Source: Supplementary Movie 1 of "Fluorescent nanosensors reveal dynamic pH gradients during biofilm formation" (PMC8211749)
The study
The authors make polyacrylamide nanoparticles about 35 nm across that report pH by fluorescence, and use them to measure pH outside the cells in cultures and biofilms of two bacteria, Pseudomonas aeruginosa and Streptococcus mutans.

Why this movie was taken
It follows P. aeruginosa wild type (PAO1-N) growing as a biofilm in a BioFlux flow channel, in minimal medium with succinate flowing at 0.25 dyn/cm². Positively charged nanosensors (5 mg/mL) are in the medium. Single panel, widefield microscope, red and green channels overlaid. Green is two pH-sensitive dyes (Oregon Green and carboxyfluorescein), which dim as pH falls; red is a pH-insensitive reference dye (TAMRA). A greener colour therefore means higher pH and a redder colour lower pH; the ratio matters, not brightness alone. Images were taken every 15 min. The printed clock runs from 07:00:00 to 16:00:00 (hours of incubation). Scale bar 50 µm. The flow direction and the dark objects are not identified in the text.

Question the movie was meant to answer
Does pH change in and around a biofilm as it grows under flow, and if so, when and where?

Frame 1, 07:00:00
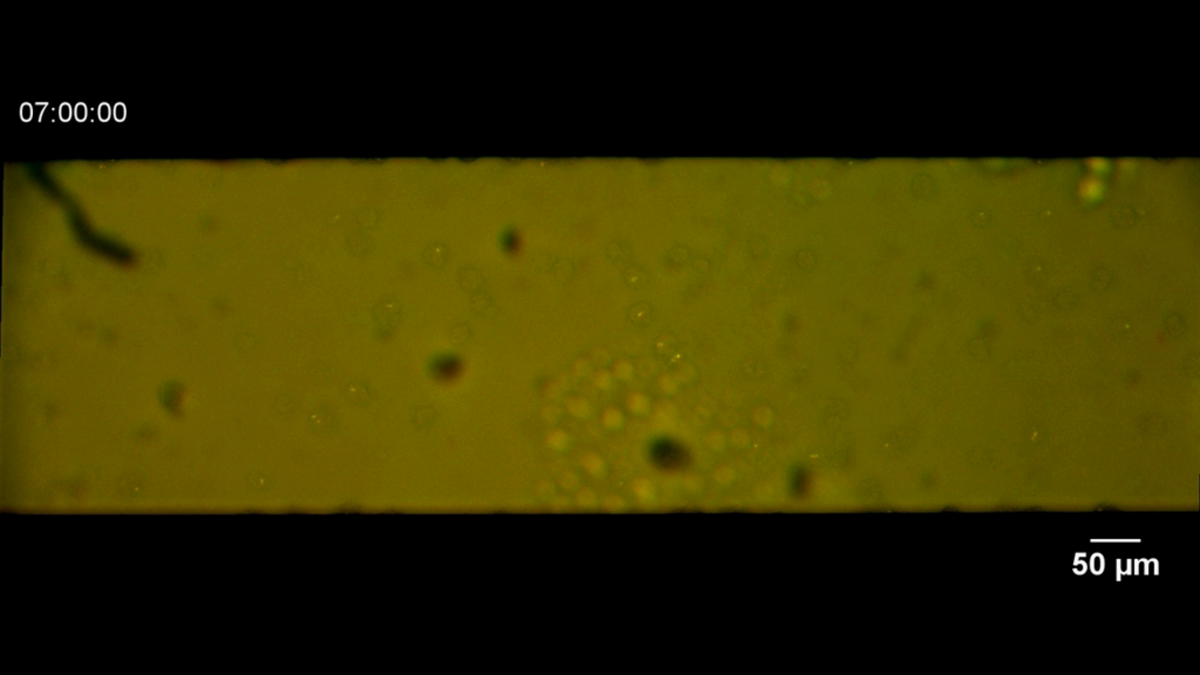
Pseudomonas aeruginosa lives here as a surface community. Cells attach to the channel, divide, and bind themselves together with a matrix of polysaccharide, protein and extracellular DNA, while gentle flow brings succinate and oxygen and carries products away. Local pH depends on that balance. Taking up and oxidising succinate, a dicarboxylate, tends to consume protons, whereas CO2 and any excreted organic acids release them. Dense biofilm can trap these products, and flow dilutes them. Cationic nanosensors should also stick to negatively charged matrix and cell surfaces, so they may report pH inside the biofilm as well as in the medium. The experiment asks whether growth shifts this balance, and where.

By 7 h the bacteria have probably already founded dozens of small microcolonies: faint ringed discs about 25 µm across are scattered along the channel, and some already hold bright sensor puncta. Their pH niche, if any, is not yet acidic, because the ratio of pH-sensitive dyes to TAMRA is nearly uniform and inside the discs runs, if anything, a few per cent toward the pH-sensitive dyes. The slight lengthwise gradient could be uneven illumination. The cluster of rounded, slightly brighter bodies near one wall looks unlike these discs and could be out-of-focus non-living material. The dark bodies and filament block or exclude signal and remain unidentified; their two-toned edges probably reflect channel misalignment rather than pH gradients.

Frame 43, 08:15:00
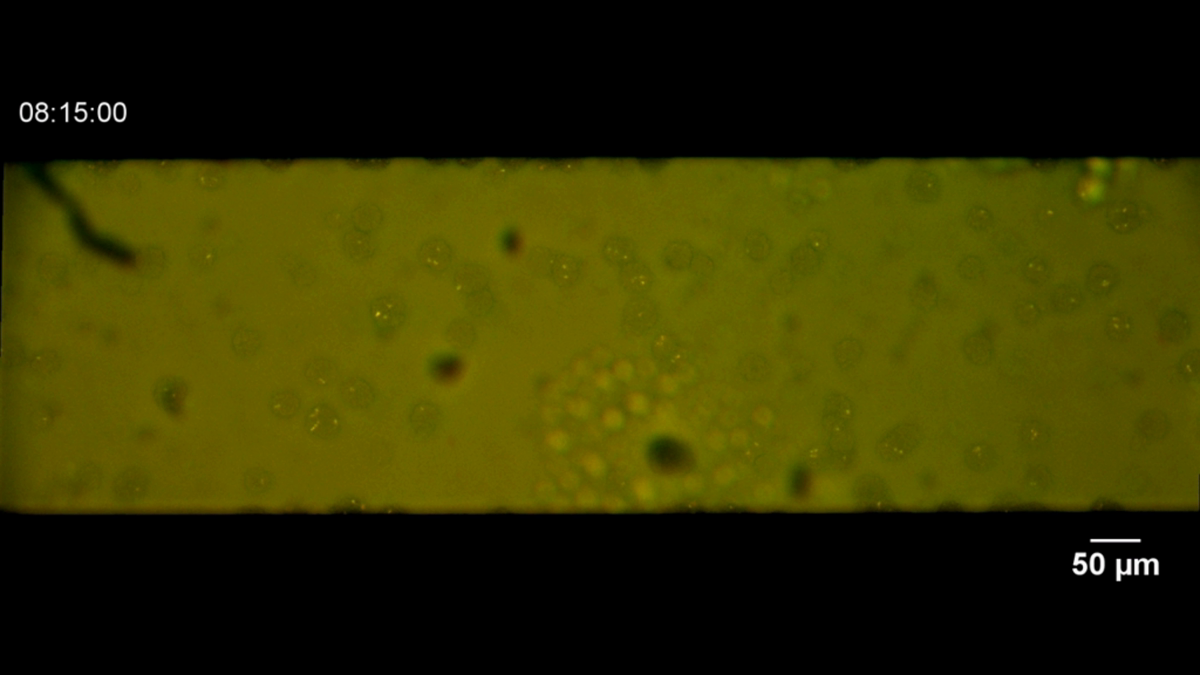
Attached bacteria are growing into separate microcolonies. The faint discs present at 7 h stay in place, become more distinct and widen from roughly 27 to 33 µm, and further discs emerge along the channel. Fixed positions and gradual enlargement fit cells dividing where they settled and being held by matrix, rather than drifting debris. The discs become about a tenth dimmer than the medium, probably because packed cells displace sensor-filled fluid, while bright puncta accumulate within many of them, likely where cationic sensors bind and concentrate on cell surfaces or matrix. Dark bumps along the walls suggest growth there too.

The group of bright spheres barely changes, making microcolonies a less likely explanation for it. The discs show no shift toward TAMRA, so acidification is not evident. The whole channel's ratio drifts toward the pH-sensitive dyes, but only because TAMRA falls by about 5% while the pH-sensitive signal stays level. Alkalinisation from succinate use should instead brighten the pH-sensitive dyes, so it is not shown, although falling sensor signal could mask it. At this shear, in a channel about 75 µm deep (BioFlux, PMC4909806), fluid should cross the view within seconds; fading of wall-bound sensor or a drift in lamp, detector or sensor supply is therefore likelier than bleaching of the passing medium.

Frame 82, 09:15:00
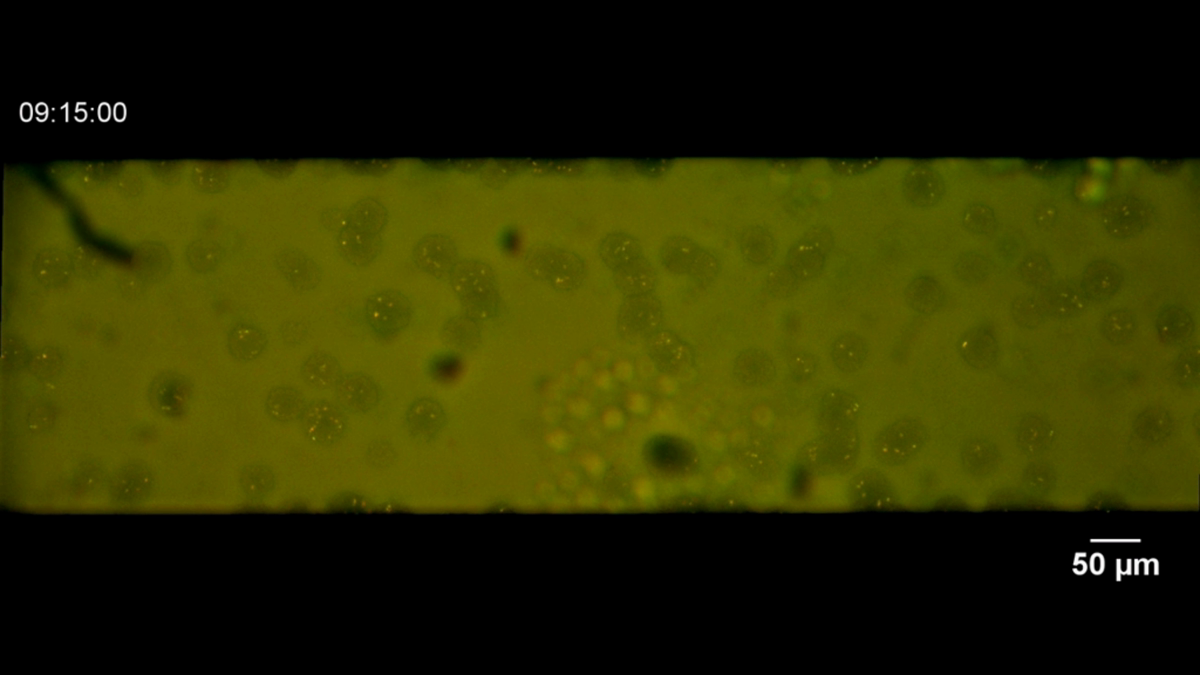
The microcolonies keep growing where they are anchored, and crowded neighbours are starting to meet. Over this hour many discs widen from roughly 33 to 42 µm, and once-separate colonies now touch or overlap into short chains. Gradual widening around fixed centres points to division within matrix-bound clusters rather than cells piling in from the flow. Faint discs that stood out poorly before are now distinct, probably colonies founded later or growing more slowly, and the bumps along both walls thicken.

The colonies also dim relative to the medium, by nearly a fifth in TAMRA, as expected if cells and matrix increasingly displace sensor-filled fluid. Puncta multiply, almost all of them within colonies, probably as more binding sites trap cationic sensor; elsewhere, positively charged dextran also concentrated in P. aeruginosa microcolonies (PMC6841743). Their own slight tilt toward TAMRA is too small and alignment-sensitive to read as acidic.

Colony interiors do not shift toward TAMRA. They run about 4% the other way, which could be cell autofluorescence or mild alkalinisation, so no acidic core is evident. The channel drifts a further 5–6% toward the pH-sensitive dyes, about equally along its length and again because TAMRA falls faster, so it gives no clear sign of alkaline medium.

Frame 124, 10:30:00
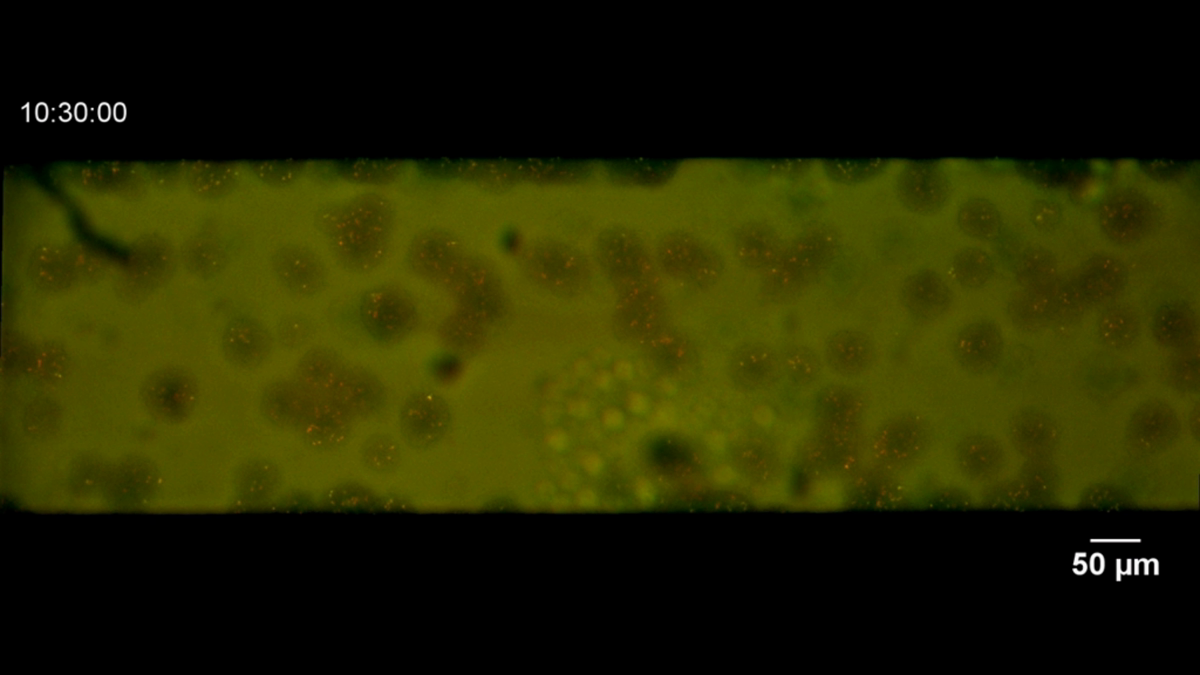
The microcolonies appear to be turning acidic inside while the medium around them does not. At 9:15 they ran a few per cent toward the pH-sensitive dyes; fused chains and clusters lose that excess by about 9:30–9:45 and solitary colonies about half an hour later, so that by 10:30 fused colonies sit roughly 10% and solitary ones 4% on the TAMRA side of the medium, while the smallest have barely shifted. The sensor puncta shift toward TAMRA too. Displaced medium alone should dim both dye groups alike, so falling pH fits better, although selective light absorption or dye effects at binding sites remain possible.

Acidification starts while growth is still brisk: colonies widen from about 42 to 52 µm over this interval, and the wall growth thickens. Merging and growth probably lengthen the path by which products escape, so respiratory CO2, and perhaps organic acids from oxygen-starved cells, accumulate faster than flow removes them. A faint TAMRA-shifted streak beside one chain may be acid leaking out, but is too weak to establish flow direction.

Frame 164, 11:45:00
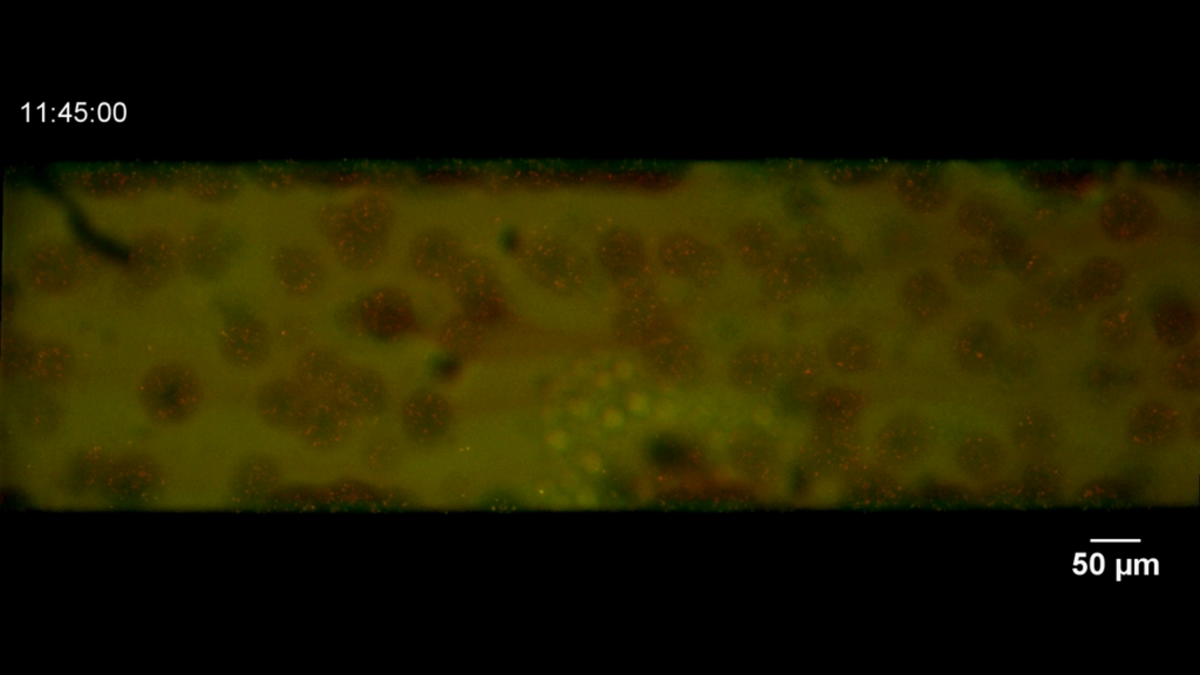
Acid made in the microcolonies now appears to be escaping into the flowing medium. By 11:00 the faint streak beside the fused chain is distinct, and similar TAMRA-shifted tails trail from nearby colonies. They persist, run along the channel and extend mainly from one side of each colony, away from the filament end. This probably marks downstream, with flow drawing released acid into plumes; matrix streamers are a less likely alternative.

Colony interiors shift further toward TAMRA, fused groups most, while most discs widen only slightly to about 50–55 µm. Deepening acidity therefore probably reflects metabolism more than added width, perhaps with more CO2 or organic acid released as oxygen runs short. The inner face of the wall growth shifts the same way, but a thin rim against the wall loses nearly all TAMRA and keeps signal in the pH-sensitive channel. Because both dyes ride on the same particle, high pH alone is a poor explanation for that rim; cell autofluorescence or optical misalignment is likelier.

From about 10:45 the medium follows, most strongly in the probable downstream third, as expected if it gathers acid from successive colonies. Its pH-sensitive signal falls by about a fifth over the interval and TAMRA by less than a tenth, so acid, rather than loss of sensor, best explains the shift.

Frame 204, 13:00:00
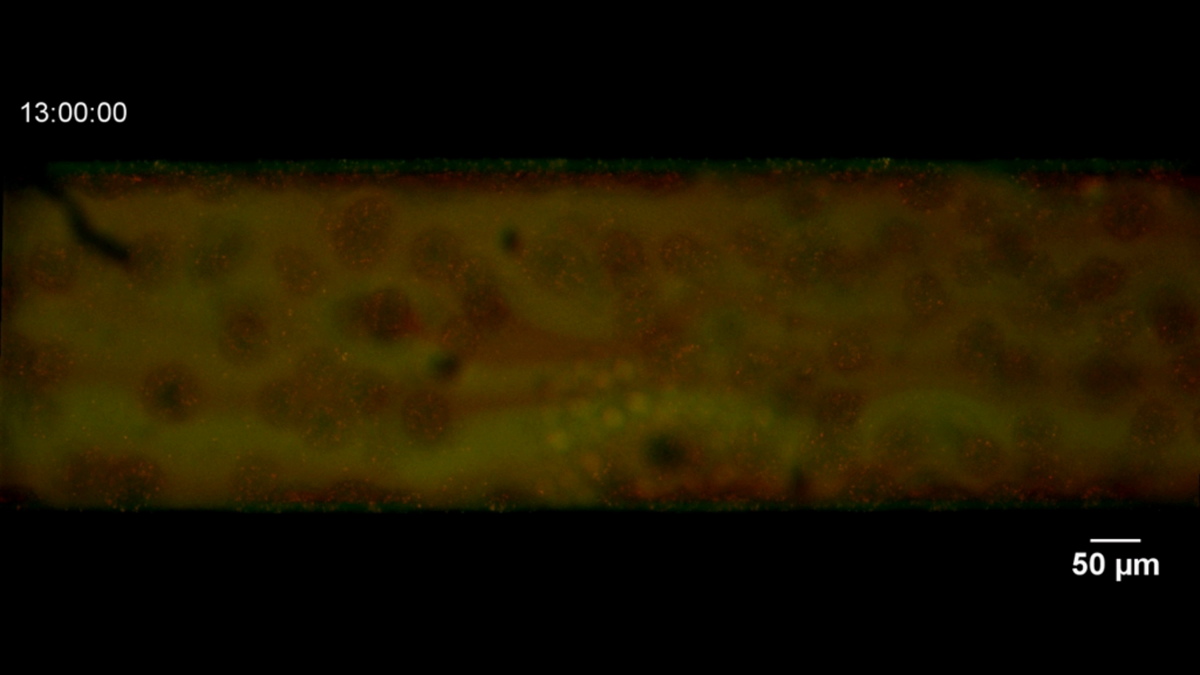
Acid from the microcolonies now appears to acidify much of the medium, in lanes set by flow. Tails shifted toward TAMRA lengthen and deepen; one that is barely visible behind a solitary colony at 11:45 is distinct by 12:15 and later runs far along the channel. Another colony gains an acidic wedge on its downstream side by about 12:30. Higher-pH lanes persist between tails and curve around colonies, as expected if laminar streams run side by side and mix mainly by diffusion. This strengthens the flow direction inferred earlier.

The medium shifts gradually at the upstream end too, so colonies beyond the view probably contribute. Bleaching would not easily create lanes behind colonies, and should hardly accumulate in fluid that flow replaces within seconds.

Most colonies no longer widen measurably. They remain on average about a tenth more TAMRA-shifted than nearby medium, but differ more among themselves: some deepen sharply while others match their surroundings. Continued metabolic output, rather than visible expansion, probably drives this phase. Acidic wall-associated growth becomes more continuous, perhaps because flow clears products slowly there, with the TAMRA-poor rim still lining both walls. Persistent sensor puncta also spread across the surface between colonies, perhaps on sparse cells, matrix or settled sensor clusters.

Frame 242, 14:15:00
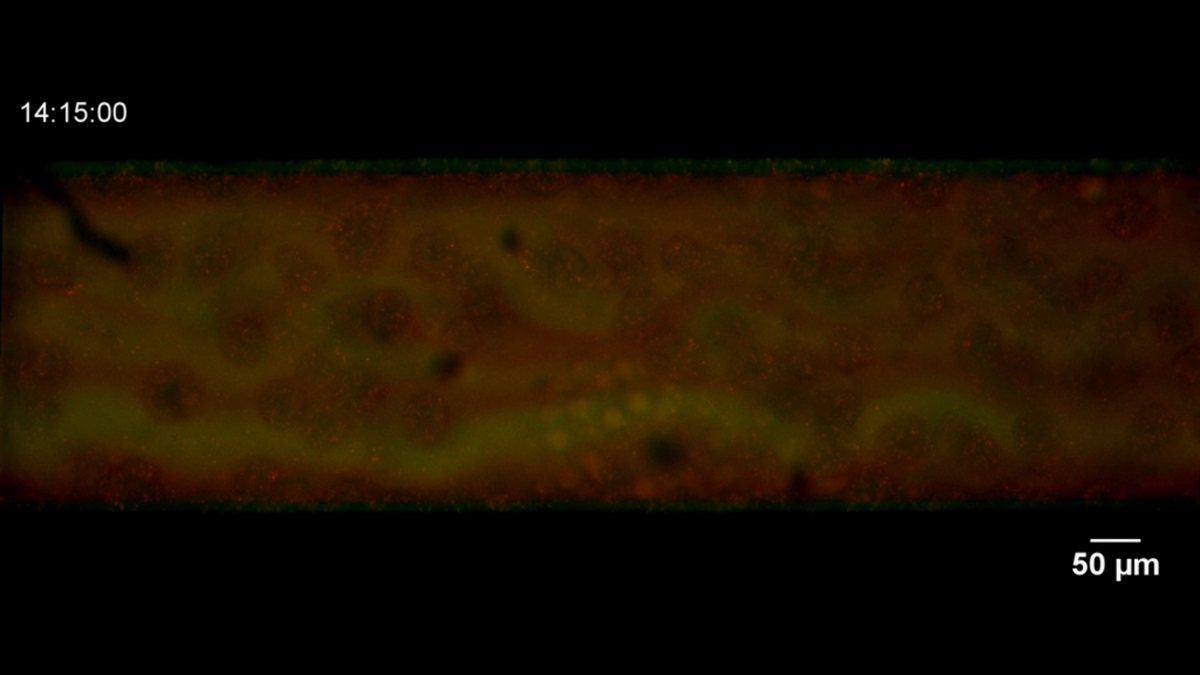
Acid output now seems to outpace flushing across most of the channel, leaving fresher medium in a few streams. The shift toward TAMRA advances gradually, including at the upstream end, and the acidic zone along the wall near the bright spheres deepens. The main higher-pH lane keeps its winding course, bending past the wall growth and spheres, and roughly its width of 30–70 µm. Its flanks acidify much faster than its core: in the upstream part the core's ratio falls about a tenth while the wall side's falls by half. Such a stable path with sharpening contrast fits steady laminar flow steered around fixed biofilm, with acid fed in from both sides and little time for it to diffuse to the centre.

The microcolonies neither widen visibly nor lose their contrast on average, remaining about a tenth more TAMRA-shifted than nearby medium. Higher-pH rims remain around several, and roughly one colony in five looks no more acidic than nearby medium, perhaps because fresher fluid is diverted around or over it. My earlier picture of colonies as the most acidic places therefore does not hold everywhere. The pH-sensitive signal falls by more than a quarter and TAMRA by under a tenth; uniform bleaching would not acidify the lane's flanks so much faster than its core.

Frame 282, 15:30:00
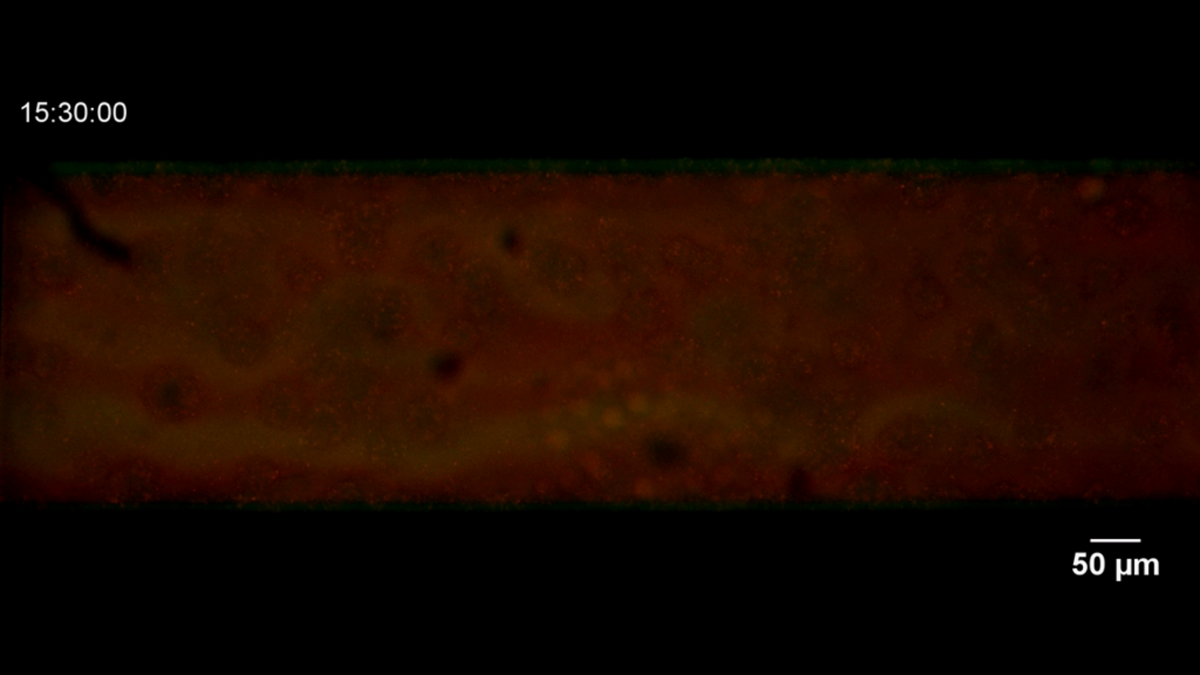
The incoming medium itself now appears to be acidic, so even the freshest streams lose their higher pH. The main lane shifts toward TAMRA across its whole width and along its length, including the upstream end, and by 15:30 it is only a faint band on its old path. The fading is gradual at first and clearest after about 15:00. Side-to-side diffusion alone should erode the lane from its edges, so growth upstream of the view is probably releasing more acid, while local colonies add theirs. The downstream third stays the most shifted, as expected if acid accumulates along the channel.

The microcolonies hold their positions without visible widening, and about a third now look slightly less TAMRA-shifted than the medium around them. They may be relatively less acidic, but cell autofluorescence could matter more as sensor signal weakens: the wall rim, poor in TAMRA, glows almost steadily in the same channel while the medium's pH-sensitive signal halves. Loss of sensor explains little of that halving, because TAMRA falls by less than a tenth. The pH-sensitive signal is, however, nearing the black floor of the display, so the direction is safer than the size of the late pH drop.

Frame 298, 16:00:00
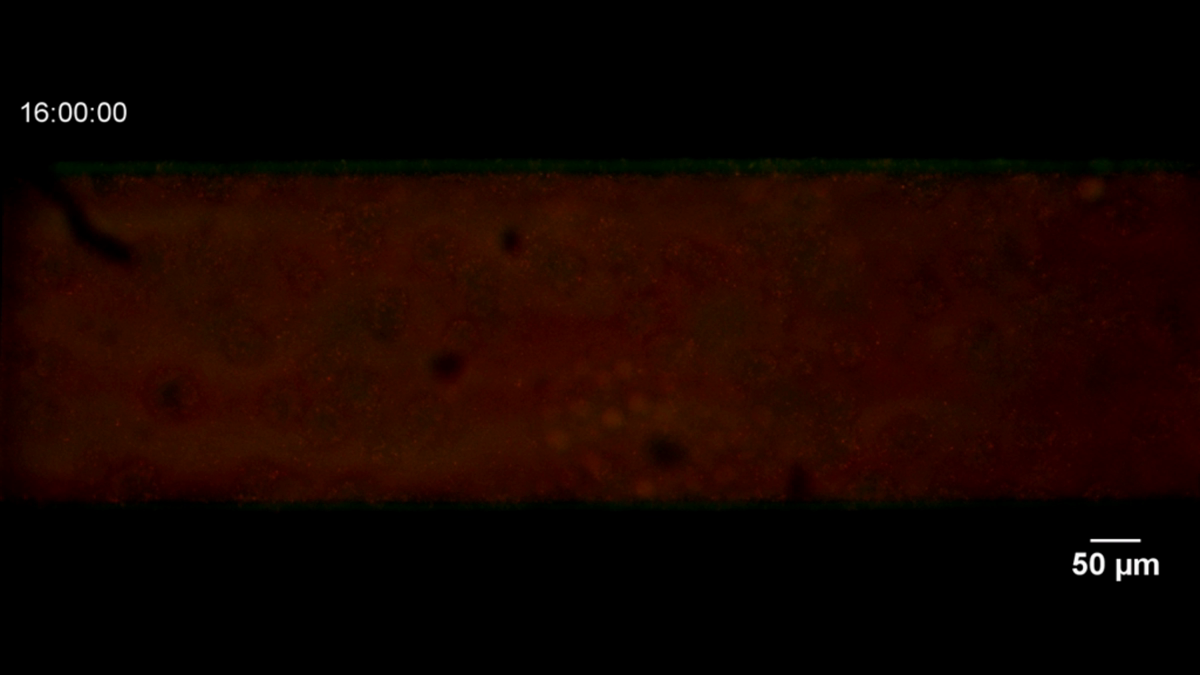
Acidification now appears to reach nearly all of the medium, leaving only a trace of the fresher streams. The main lane is weaker at 15:45 and barely traceable at 16:00, and the higher-pH arc around a downstream colony fades almost to nothing with it. The lane fades along its length without being displaced, which supports increasingly acidic inflow, probably from growth upstream, over a rerouted stream. The upstream part stays less TAMRA-shifted than the downstream third, so colonies in view probably still add acid.

The bright spheres shift toward TAMRA along with the lane, so they seem to report or transmit the surrounding medium's pH rather than maintain their own; their identity remains open.

The microcolonies neither widen nor detach visibly, and more than half no longer look more TAMRA-shifted than nearby medium. That may mean the medium has caught up with them, but cell autofluorescence could do the same, since the TAMRA-poor wall rim now outshines the medium in the pH-sensitive channel. Overall, acidity appeared first inside the colonies, then in downstream plumes, and finally channel-wide. This last step is the least secure in size: the pH-sensitive signal halves again to near the display's black floor, where the ratio exaggerates any fall, while TAMRA dims by about a seventh.

